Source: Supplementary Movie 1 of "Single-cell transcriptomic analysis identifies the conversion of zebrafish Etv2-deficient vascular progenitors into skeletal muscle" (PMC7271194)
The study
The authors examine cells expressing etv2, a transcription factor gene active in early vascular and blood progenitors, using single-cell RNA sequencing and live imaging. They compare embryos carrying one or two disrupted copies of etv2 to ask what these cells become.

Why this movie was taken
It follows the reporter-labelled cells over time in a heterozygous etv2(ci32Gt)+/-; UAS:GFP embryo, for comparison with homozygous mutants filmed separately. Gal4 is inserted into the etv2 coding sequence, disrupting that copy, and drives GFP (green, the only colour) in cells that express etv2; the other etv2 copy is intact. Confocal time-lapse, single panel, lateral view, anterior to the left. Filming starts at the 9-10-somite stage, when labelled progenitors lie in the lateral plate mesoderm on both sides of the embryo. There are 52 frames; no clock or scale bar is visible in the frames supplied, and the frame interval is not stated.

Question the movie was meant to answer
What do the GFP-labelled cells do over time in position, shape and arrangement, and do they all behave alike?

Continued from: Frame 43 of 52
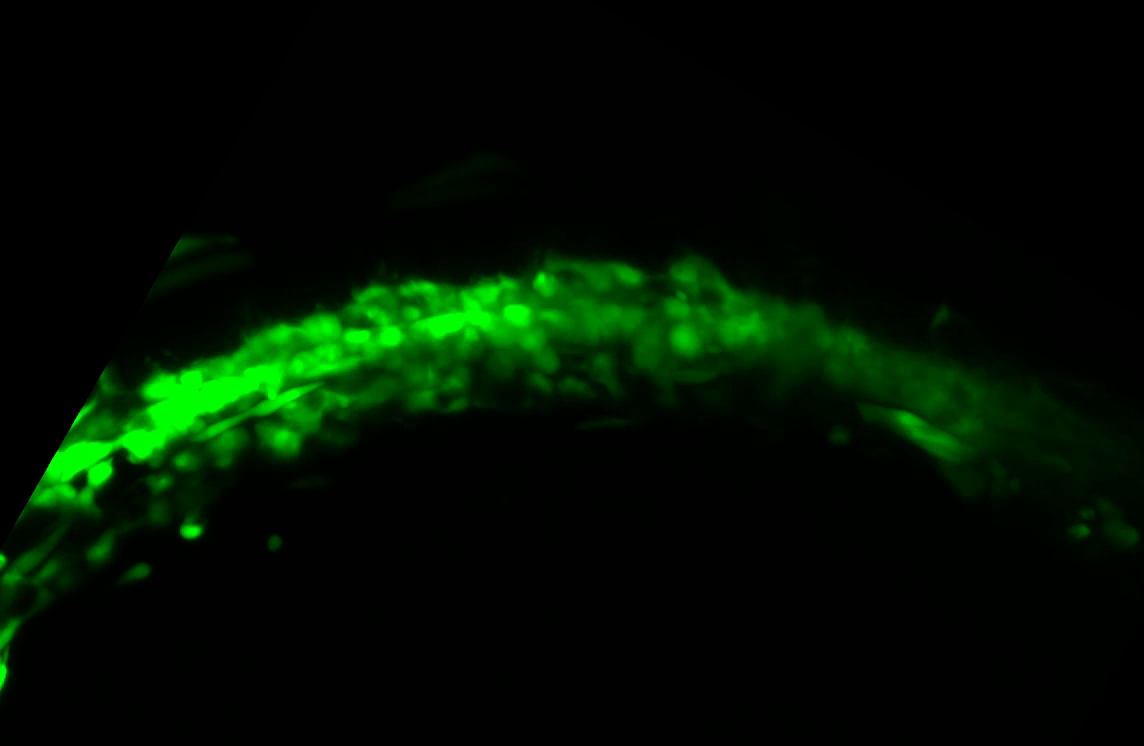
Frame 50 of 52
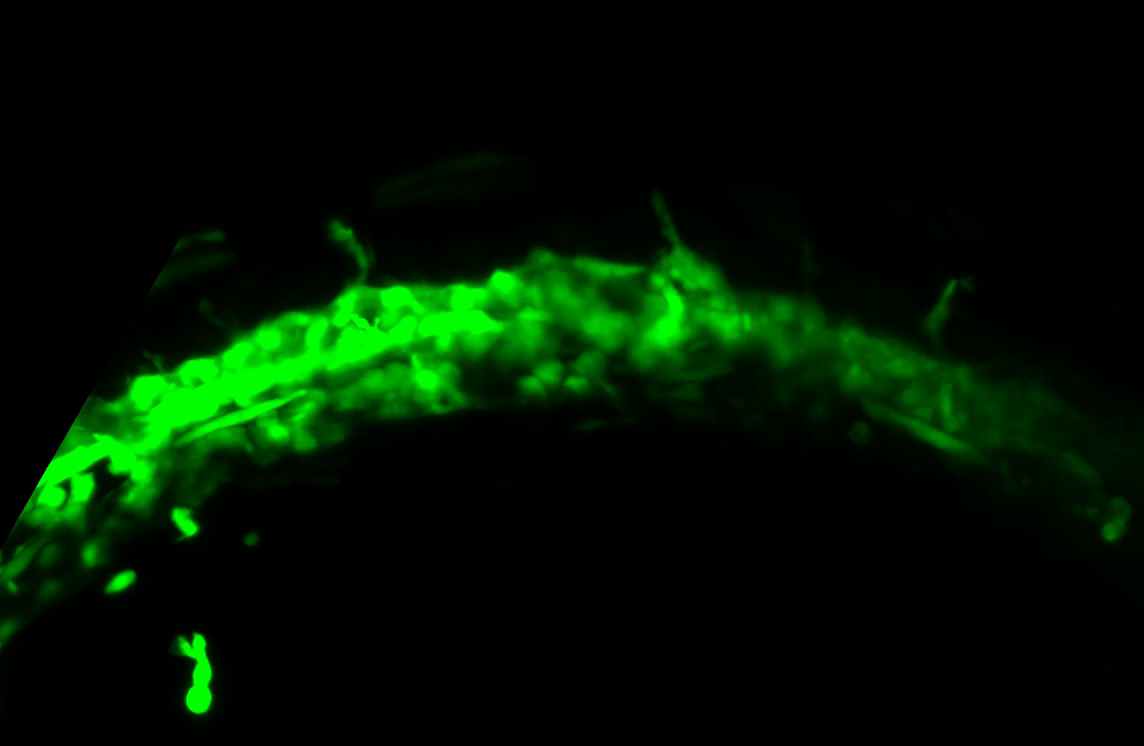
The axial cord has begun angiogenic sprouting, with endothelial cells now growing out dorsally from an already assembled vessel primordium. The posterior process seen first at frames 42-43 is joined to the cord by a stalk from frame 44. The mid-trunk bulge sends out a thin process at frame 44, and an anterior sprout buds at about frames 44-45, lengthens from frame 46 and branches at its tip; fainter ones appear between the mid-trunk and posterior sprouts and ahead of the anterior one. Neighbours lie at nearly equal distances, except that the anterior and mid-trunk sprouts are about two such intervals apart. This fits intersegmental vessels, which in zebrafish sprout from the dorsal aorta along somite boundaries in response to Vegf, with one position still lacking a visible sprout.

Other labelled cells are probably myeloid, a lineage that needs etv2 in zebrafish (PMC3045372). Very bright cells appear over the yolk from frame 47, shifting too far between frames to track; one enters ventrally at frame 49 and by frame 50 has a forked front, as a migrating macrophage would. The small bright anterior cell extends and bends, so it is living and motile. The fibre-shaped dorsal cells stay in place and are not part of the sprouts. A lumen remains unproven.

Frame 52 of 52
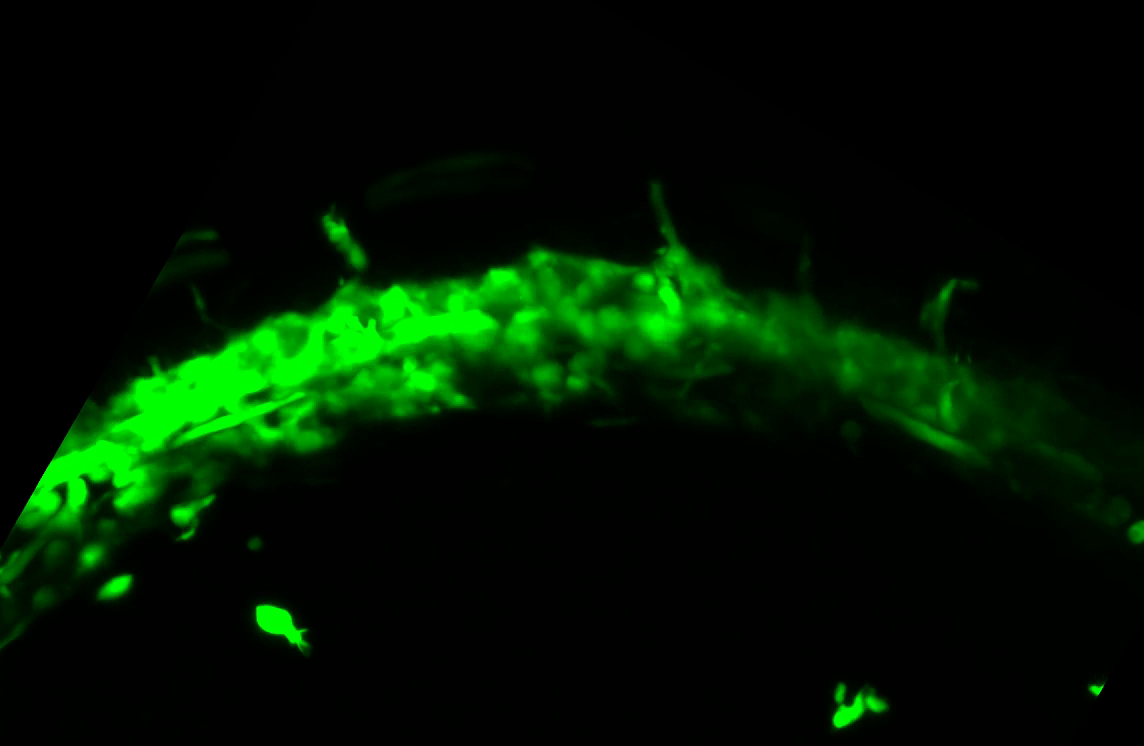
The new sprouts are elongating while the axial cord behind them holds its shape, so endothelial growth has moved to the vessel's dorsal edge. The mid-trunk sprout reaches slightly higher and the posterior tip hooks farther back. The anterior sprout straightens dorsally as its base thins almost to a gap, probably because its cell body is advancing along a stalk now too thin or deep to detect; true detachment is possible.

The forked cell over the yolk spreads and turns, re-forms its branched processes at its posterior end and moves dorsally and posteriorly within two frames. This amoeboid remodelling strengthens the macrophage reading. Two more bright bodies, one branched, appear over the posterior yolk only at frame 52. The small anterior cell extends a process toward the cord, while its elongated neighbour stays put.

Even with one intact etv2 copy, then, labelled cells do not behave alike: most build vessels, some roam, probably as myeloid cells, and a few dorsal cells are long, fixed and fibre-shaped, probably muscle. Lumen formation remains unproven.

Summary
Etv2 directs lateral plate mesoderm cells toward vascular and early blood fates; here one intact copy supplies it while Gal4 from the disrupted copy drives long-lasting GFP. At frame 1, mostly rounded progenitors formed a strip along the flank. By frame 8, anterior cells had lengthened and gathered dorsally into a cord as the strip thinned. This spread posteriorly, filling the mid-trunk by frame 15 and drawing in the posterior strip through a recruitment column (frames 16-29). Some progenitors may have divided (frames 17-22 and 30-36), and at least one probably died (frames 22-27). From frames 29-43, cord cells elongated, tightened their contacts and brightened anteriorly, with long strands beneath. Meanwhile a few labelled cells well dorsal to the cord stretched in place into fibre shapes (frames 25-50). Dorsal sprouts grew from the cord (frames 42-52), at spacing that fits intersegmental vessels, while branched motile cells appeared over the yolk (frames 47-52). Timing is in frames only. Artery, vein and lumen could not be distinguished.

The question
The movie answers this partly. It clearly shows most labelled cells shifting from a flank strip to an axial cord (frames 1, 15, 22), changing from mostly rounded to elongated and tightly joined (frame 43), then sprouting dorsally (frame 52). They do not all behave alike: anterior cells assemble before posterior ones, some slender cells stay ventral, at least one breaks up, a few dorsal cells become fibre-shaped, and others roam over the yolk. Fate is less certain. Vessel and muscle identity rest on position and shape, and myeloid identity on motility, without lineage markers or complete tracks. A second heterozygous embryo likewise forms a cord, sprouts and dorsal fibre-shaped cells. In the homozygous mutant movie the strip loosens but no continuous cord forms, and many labelled cells become small round bodies or long fibres, so the exceptions seen here resemble the mutant's common outcomes.

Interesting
1. Dim, long, parallel cells lie well dorsal to the cord (frames 43 and 52). Followed back, one group is a single rounded cell at frames 21-25 that draws into two fibres by frame 33; another dim cell lengthens about threefold from frame 22 to 50 without moving. This shape change fits muscle differentiation, not migration. Their origin is open: both are already dorsal when first seen, so they could be lateral plate cells that strayed, or somite cells, since zebrafish dermomyotome contains one or two etv2-positive cells per somite (PMC10495111). Gal4 could also be ectopically active. Confidence in muscle is moderate, in lateral plate origin low; test with a muscle marker, photoconversion in the strip and etv2 transcript detection.

2. Cord GFP rises late and sprouts are labelled, although etv2 transcripts are gradually lost in zebrafish from about the 26-somite stage (PMC3045372). Reporter accumulation is likeliest, with continued promoter activity possible; loss of feedback from the disrupted copy is speculative. The brightening is clear, its cause is not. Compare a destabilised reporter with nascent etv2 transcripts.

3. The anterior cell that took a dumbbell shape at frame 10 never joins the cord and fragments at frames 22-27. Reduced Etv2, Gal4/GFP toxicity or normal culling could explain it. Death is probable, its cause unknown; test with a caspase reporter in heterozygotes and in wild-type embryos carrying an independent vascular Gal4.

